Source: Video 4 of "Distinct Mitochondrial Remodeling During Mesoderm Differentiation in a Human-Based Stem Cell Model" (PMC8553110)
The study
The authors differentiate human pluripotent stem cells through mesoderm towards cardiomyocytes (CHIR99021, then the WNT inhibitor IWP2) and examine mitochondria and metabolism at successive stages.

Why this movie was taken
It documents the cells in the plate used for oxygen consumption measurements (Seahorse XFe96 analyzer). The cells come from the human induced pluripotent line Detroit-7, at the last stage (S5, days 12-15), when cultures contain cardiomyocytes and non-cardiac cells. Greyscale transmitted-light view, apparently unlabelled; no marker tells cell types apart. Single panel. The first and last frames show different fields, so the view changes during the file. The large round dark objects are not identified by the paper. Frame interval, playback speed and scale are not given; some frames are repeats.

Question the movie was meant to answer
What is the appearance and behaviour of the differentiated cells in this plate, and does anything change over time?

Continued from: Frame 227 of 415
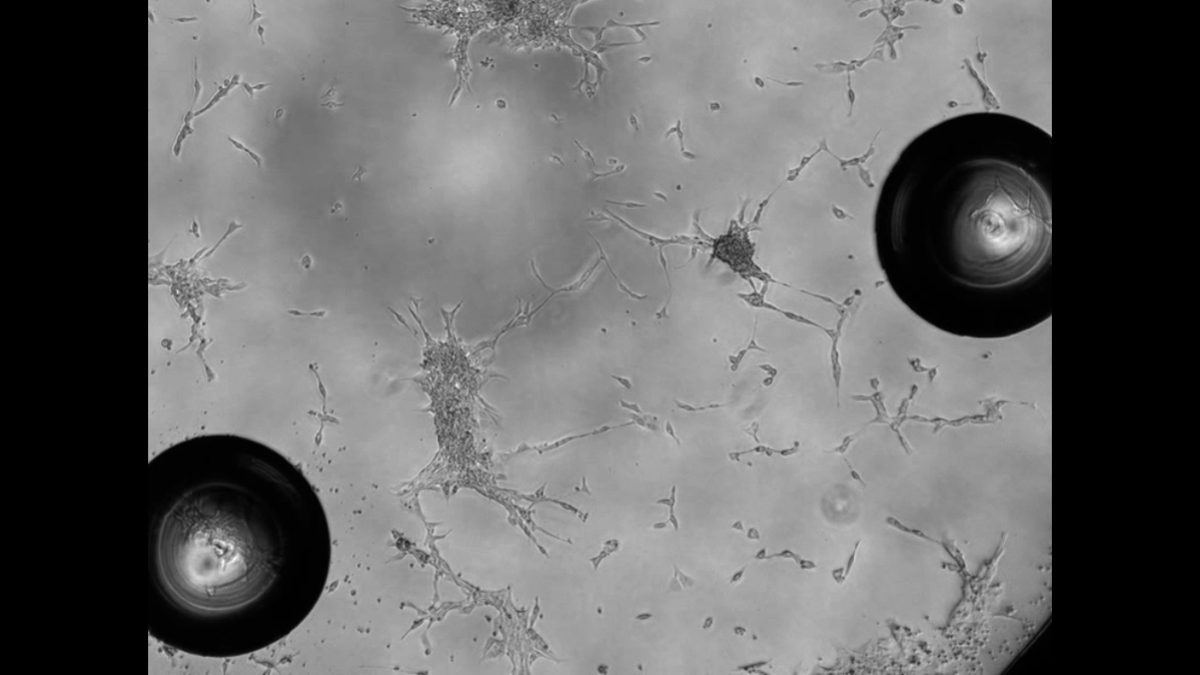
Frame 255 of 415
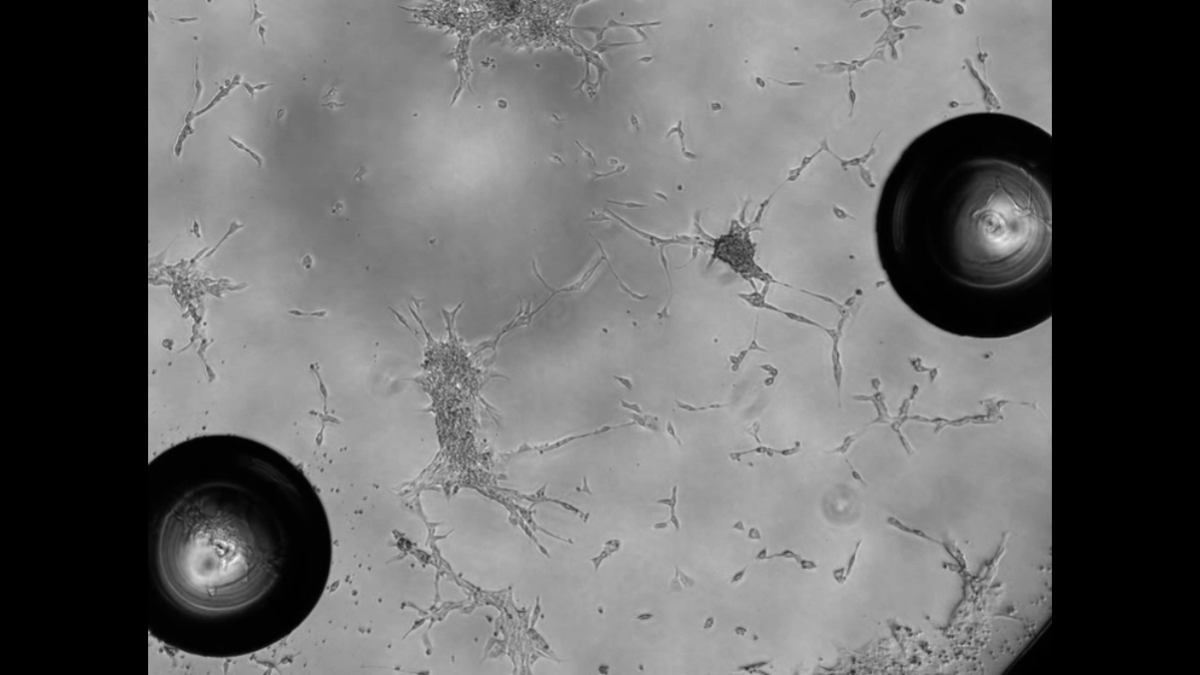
The clusters complete another round in the same order. The knot holds its contraction over frames 227–235 and releases at 236. At frame 248 the elongated island, the large cluster's edge, the branched mass near the rim and the branched cluster to one side shorten together, and they are mostly relaxed by frame 255. The island group's beat thus repeats after about 29 frames, close to its previous interval. A steady repeat in several places is what spontaneous pacemaking produces and what drift or focus change would not.

The long chain leaving the island's upper end has a far end that meets another slender cell close to the processes radiating from the knot, with only a narrow gap visible between them. If that gap is closed by thin contacts, conduction across it could be slow enough to make the knot late. If it is truly open, the knot must pace itself. The two possibilities cannot be separated by motion alone.

The forked processes at the island's end neither extend nor retract lastingly, so I see no crawling on this time scale.

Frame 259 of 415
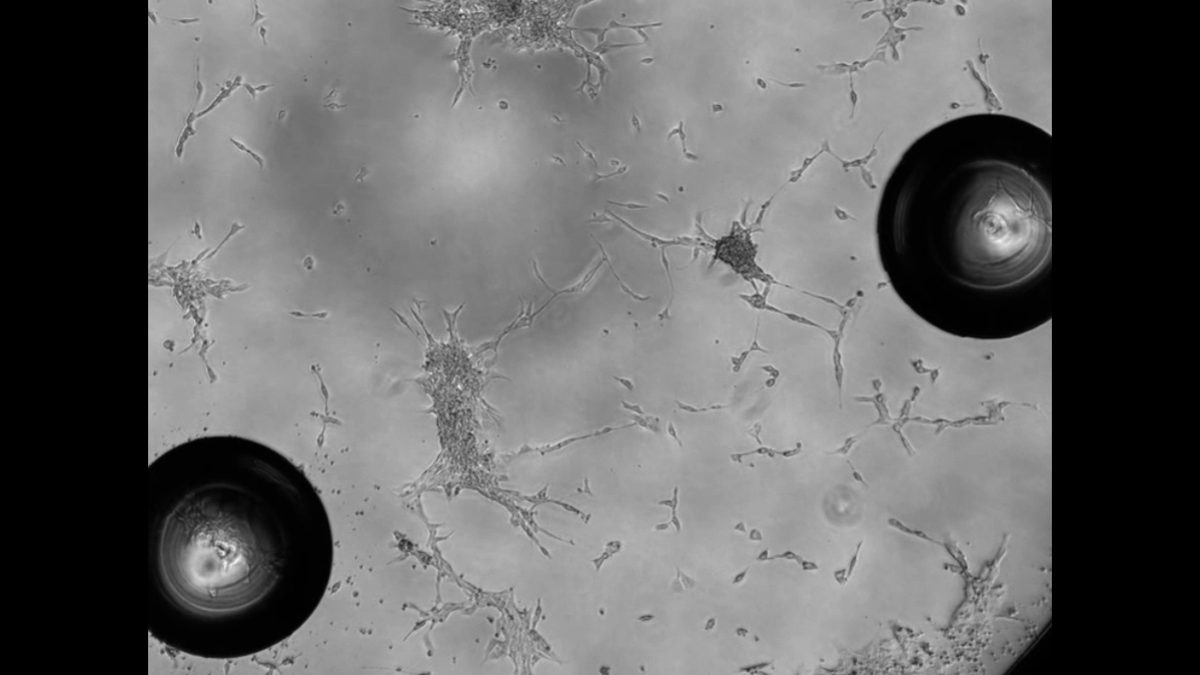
The knot contracts again in this short stretch. It is at rest at frame 255 and shortened at frame 259, about 32 frames after its previous beat, while the elongated island completes the last of its relaxation. A slight shift shared by the knot, the islands and both stops is the plate being nudged, and the knot's change of shape remains after that is set aside.

The knot has now followed the island group by 8 frames once and by 11 frames this time. A lag of similar size fits a slow or indirect electrical link from the island group, perhaps through thin non-cardiac cells. It also fits an independent pacemaker with almost the same rate, and two intervals are too few to tell these apart.

The image refreshes only about once every three frames here, so each onset could be a few frames earlier than it appears, and the shape of the contraction itself is not resolved.

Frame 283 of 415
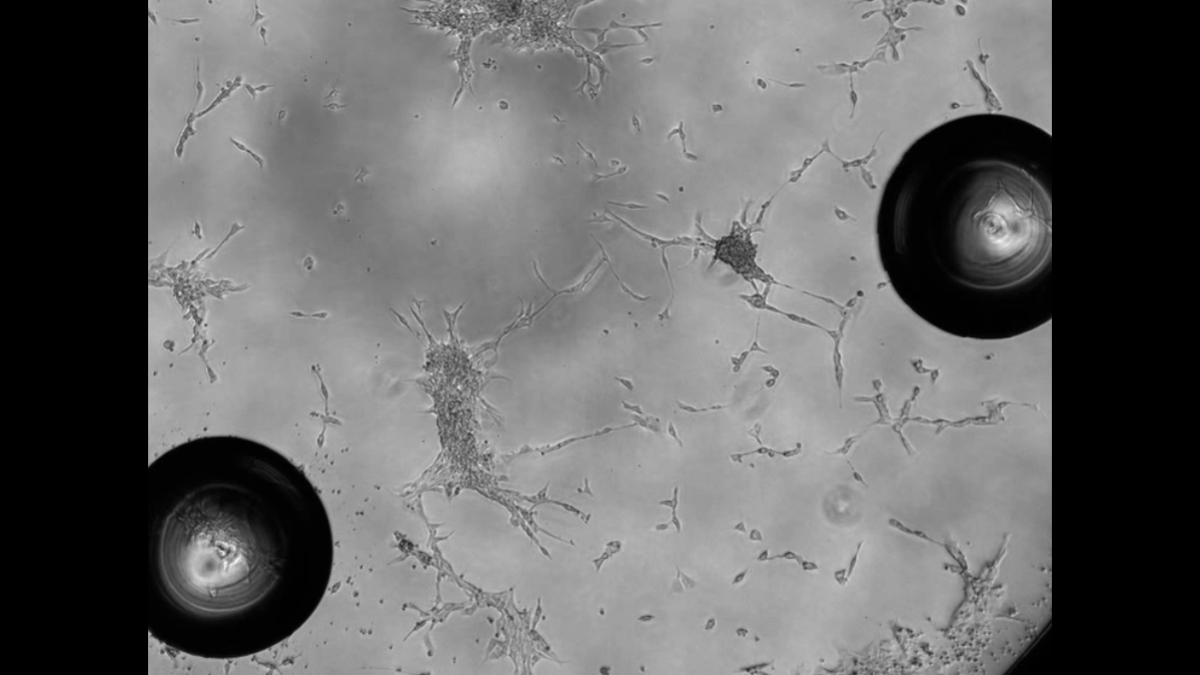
The knot relaxes, and the island group then beats. The knot stays shortened to about frame 266 and lengthens gradually until roughly frame 274, a slower release than the onset. At frame 281 the elongated island contracts again, its margins converging on its middle by about one percent, and the string of cells beside it, the branched mass at the rim and the branched cluster to one side move inward in the same image. The large cluster's edge has also shifted. The branching chain of cells lying between these masses does not move.

The island's beats now fall at frames 219, 248 and 281, with gaps of 29 and 33 frames, so the rhythm is fairly regular. Small variation of this kind is common in spontaneously beating stem-cell cardiomyocytes, although the coarse refresh also contributes.

Rapid shortening and slower relaxation is the usual order in cardiomyocytes, since calcium is released quickly through open channels and must then be pumped back at the expense of ATP.

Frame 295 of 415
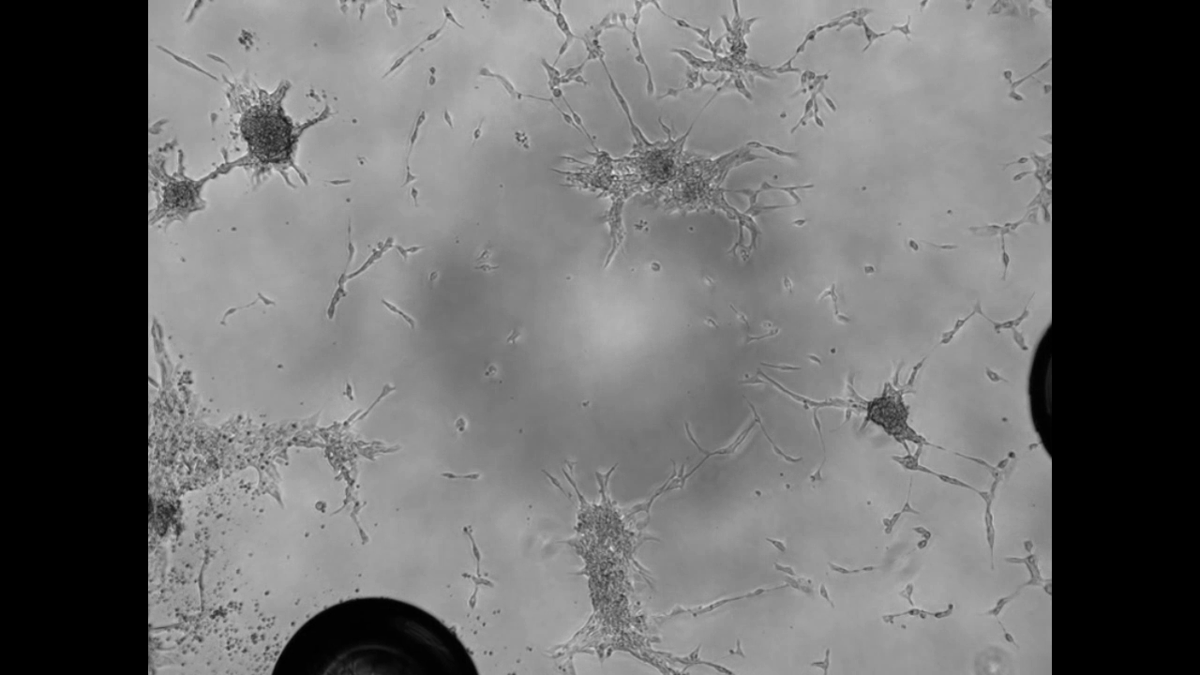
The beat that began in the elongated island dies away while the plate slides: the island is still partly shortened at frame 284 and close to its resting length by about 288–291. The knot then appears shortened at frame 292, again about 11 frames after the island, and partly released at 295. These states come from brief held views between moves, so they are less certain than beats seen with the plate still.

The move also reveals more of how these cells are organised. Two more compact aggregates, the larger dark and probably several cells deep, are joined by a short cellular bridge and ringed by radiating processes. The large cluster beyond the island has a dense core within a flatter margin, and a long strand ties it to a further network. The branched cluster to one side proves to be the tip of a broad, crowded mass, which may explain how clusters that looked separate can beat together.

Cell–cell cohesion and tension probably maintain these aggregates. Many small round bodies surround the crowded mass; they may be dead cells, debris or unattached cells.

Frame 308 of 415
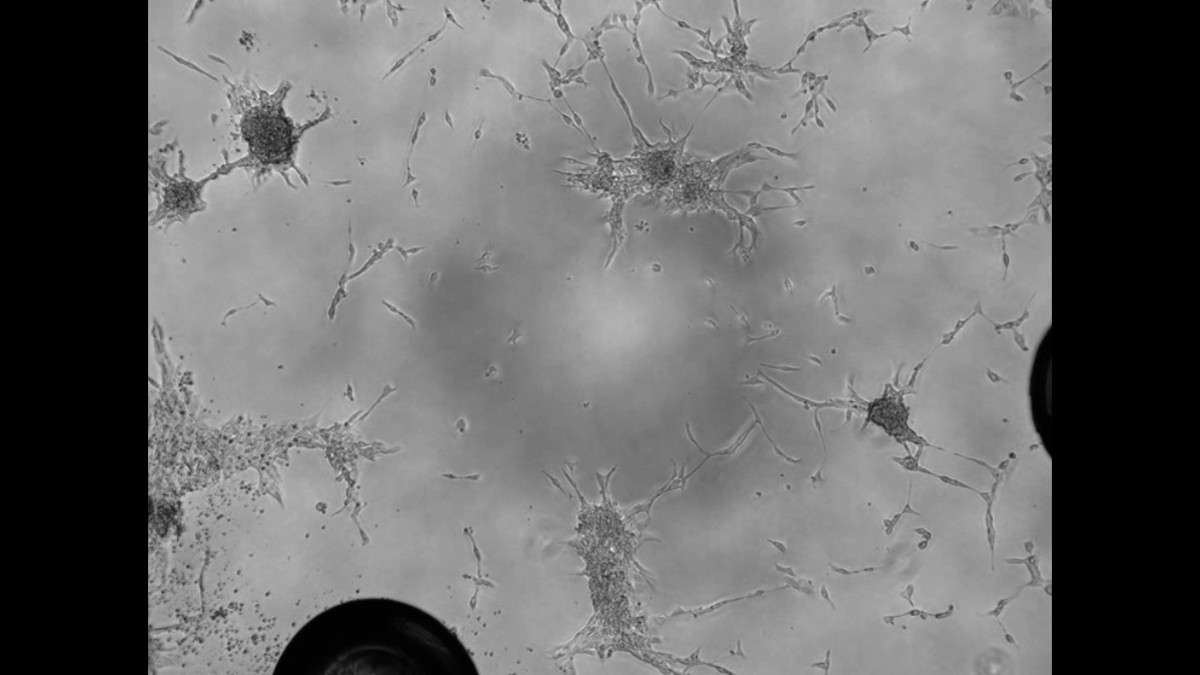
The large cluster contracts in this field. At frame 302 its core and flat margin draw inward, and a smaller branched cluster in the neighbouring network shortens in the same image; both are still shortened at frame 308. The bridged pair of compact aggregates, the crowded mass and the elongated island show no beat at these moments. The large cluster had last moved with the island, only about 21 frames earlier, so it has now beaten without it. Whatever links those two masses does not hold them in step on every beat.

The larger aggregate's quiet is not evidence that it lacks cardiomyocytes, because this stretch is shorter than one beat interval seen elsewhere in the well.

The small round bodies around the mass keep their pattern. Freely suspended cells would probably drift in the medium after the plate's recent move, so these are more likely settled on or stuck to the substrate. That does not show whether they are alive. If many are dead cells or debris, they would add DNA or protein to the well without adding respiration, which could lower a normalised oxygen rate.

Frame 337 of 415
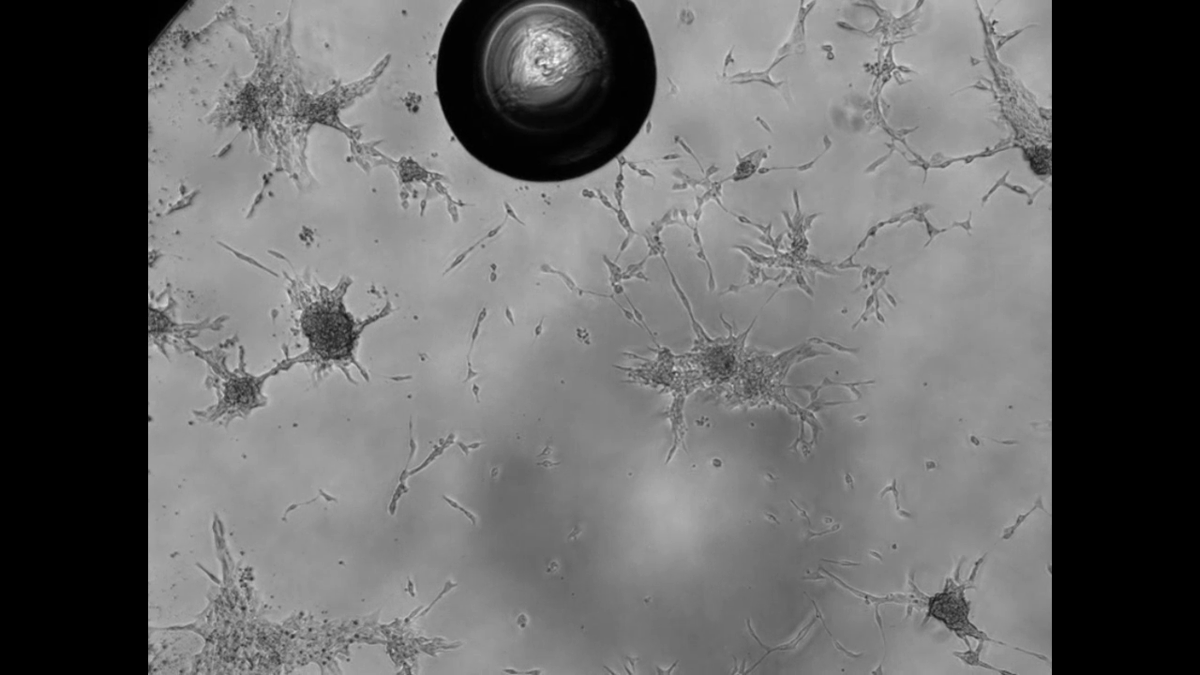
The clusters contract one after another while the plate slides. The part of the elongated island still in view is shortened at frames 309–318, the knot at about 319–327, a spread mass near the rim at 328–332, and the large cluster with its neighbouring branched network at 333–336, relaxing by 337. The crowded mass has begun to shorten at 337. Each comparison is between brief held views, so individual onsets are approximate, but the inward pull toward each cluster's own middle is not something sliding plastic would cause. The sequence shows several rhythms in one well.

The move shows how the cells are organised. The bridged pair continues into another cluster through a second cellular link. The large cluster's straight strands reach a branching mesh beside a third stop, and near the rim the spread, dense-centred mass tapers through a chain of cells into a small knot. Evidently, such visible continuity does not guarantee shared timing.

In Seahorse wells, the probe rests on such stops, enclosing a small volume of medium above the cells. All these nodes, beating or resting, would contribute to one oxygen reading.

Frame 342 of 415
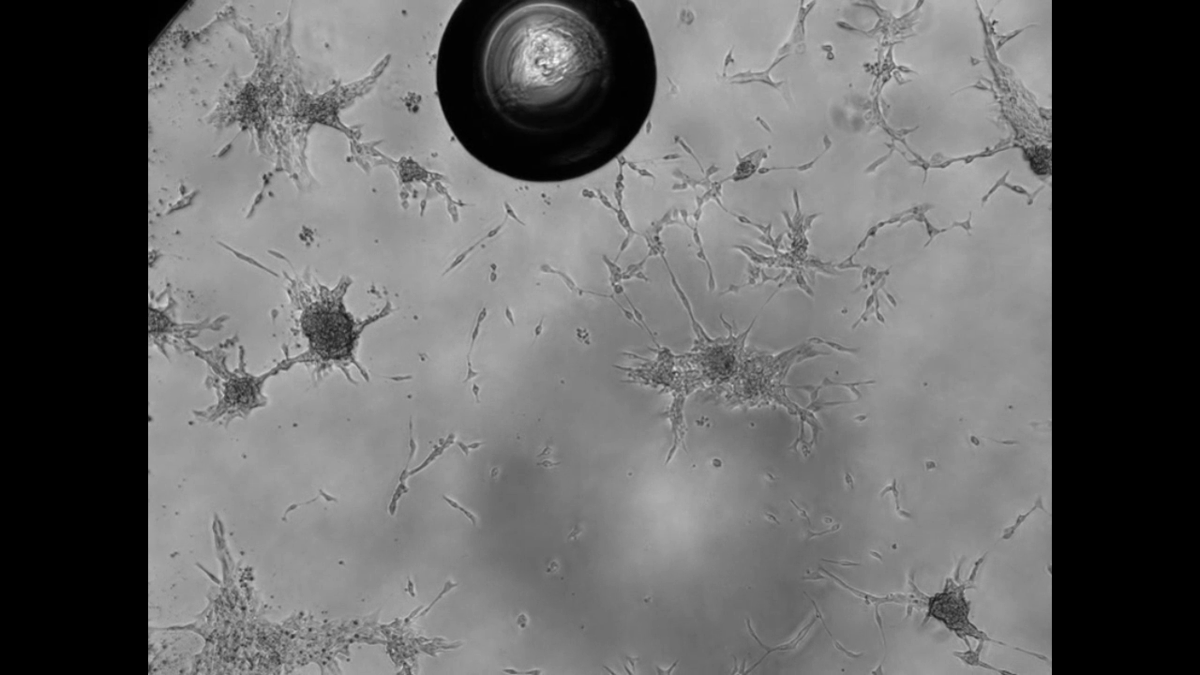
The crowded mass is held partly shortened through this brief stretch, its branched edge displaced inward, while the large cluster has almost finished relaxing from its last beat. The bridged aggregates and the rim mass with its tapering chain are at rest. I see no new contraction begin between these moments.

That stillness carries little weight, because these frames repeat essentially one recorded image. It is a snapshot of a well in which different clusters are at different phases of the beat: one shortened, one relaxing, others waiting. An oxygen probe, which averages over seconds to minutes, would register only the sum of these cycles and could not tell synchronised beating from this staggered pattern.

The large cluster's free-ended processes keep their forks and tips, so a beat moves their bases slightly without making the cells let go of the substrate.

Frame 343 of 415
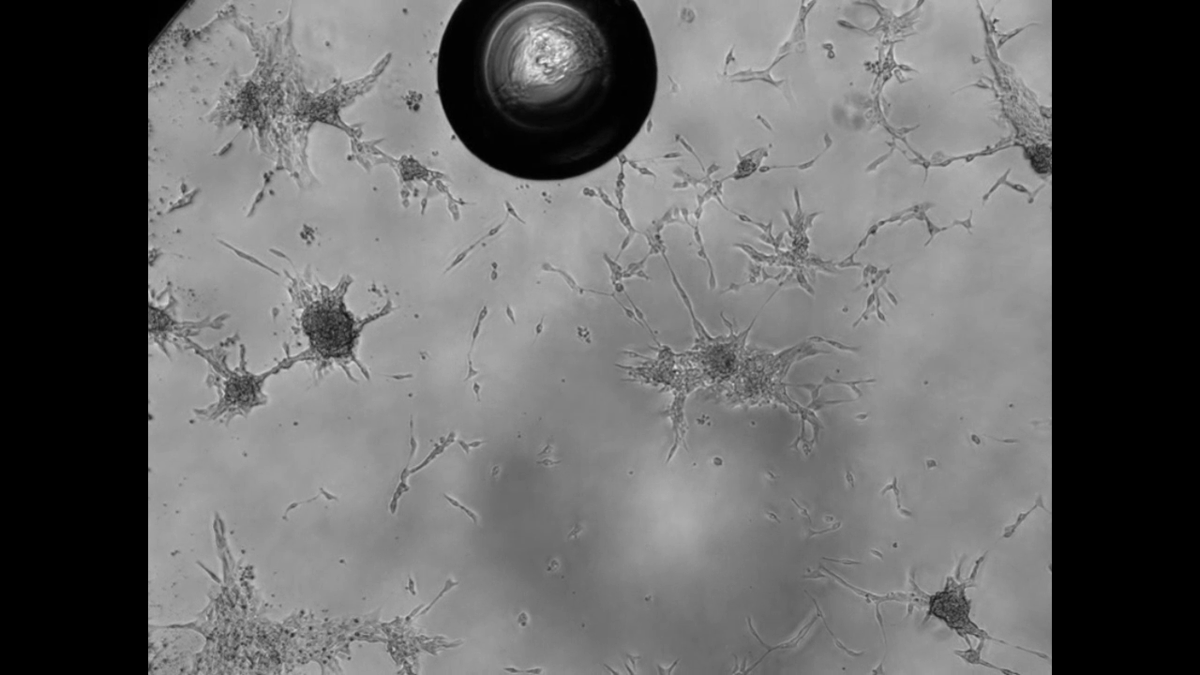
The bridged pair of compact aggregates contracts at this step. The plate also nudges slightly, carrying the stop and all the cells with it, but once that shared shift is set aside the margin of the larger aggregate moves in toward its centre and the smaller one shortens with it, each by about one percent. At the previous frame both were at rest. The lone spindle cells on bare substrate keep their places, as they should if the floor is rigid and the pull comes from inside the tissue.

Both ends of a visible cellular bridge shortening in the same image suggests that the bridge, or cells in contact with it, carries the electrical signal, probably through gap junctions. Two pacemakers coinciding once would look the same. The crowded mass is meanwhile lengthening, and the rim mass and large cluster are near rest.

This also shows that the darkest aggregate, probably several cells deep, contains contracting cells; the quiet seen in it earlier was a pause.

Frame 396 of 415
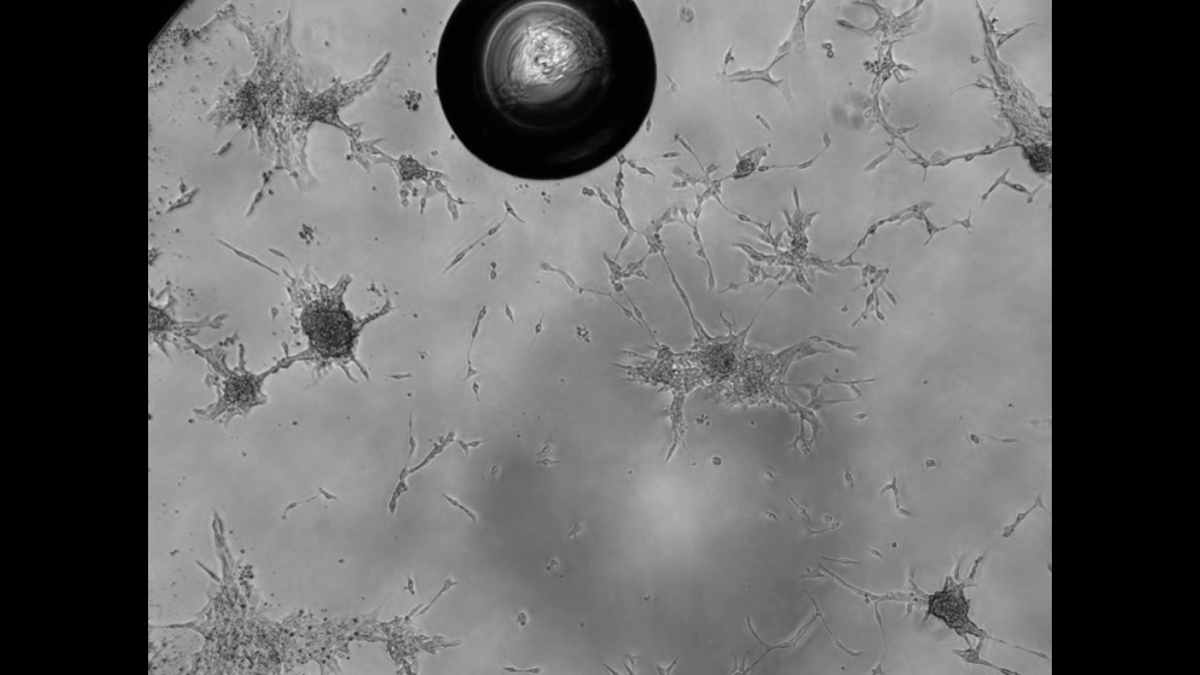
Nearly every dense cluster in this field beats during its longest steady view, each in turn. The bridged pair stays shortened until about frame 355. The compact knot contracts at 356–359. The rim mass, the large cluster and the small branched network near it shorten together at 363 and relax by steps to about 376. The crowded mass follows at 377–382, and the larger bridged aggregate again from 383, with its small partner moving little this time. A weak movement of the knot ends the stretch. The lone spindle cells stay put.

The rim mass and large cluster had contracted a few frames apart on their previous beat and now coincide, so their timing is loosely coupled or independent. The smaller aggregate moving with its partner on one beat but hardly on the next suggests that their bridge conducts unreliably or that its response varies.

Visible beating does not measure metabolism. In other work, glycolysis is a major energy source for immature stem-cell cardiomyocytes (PMC6769886), and non-cardiac cells respire too. No cell visibly rounds up, detaches or divides.

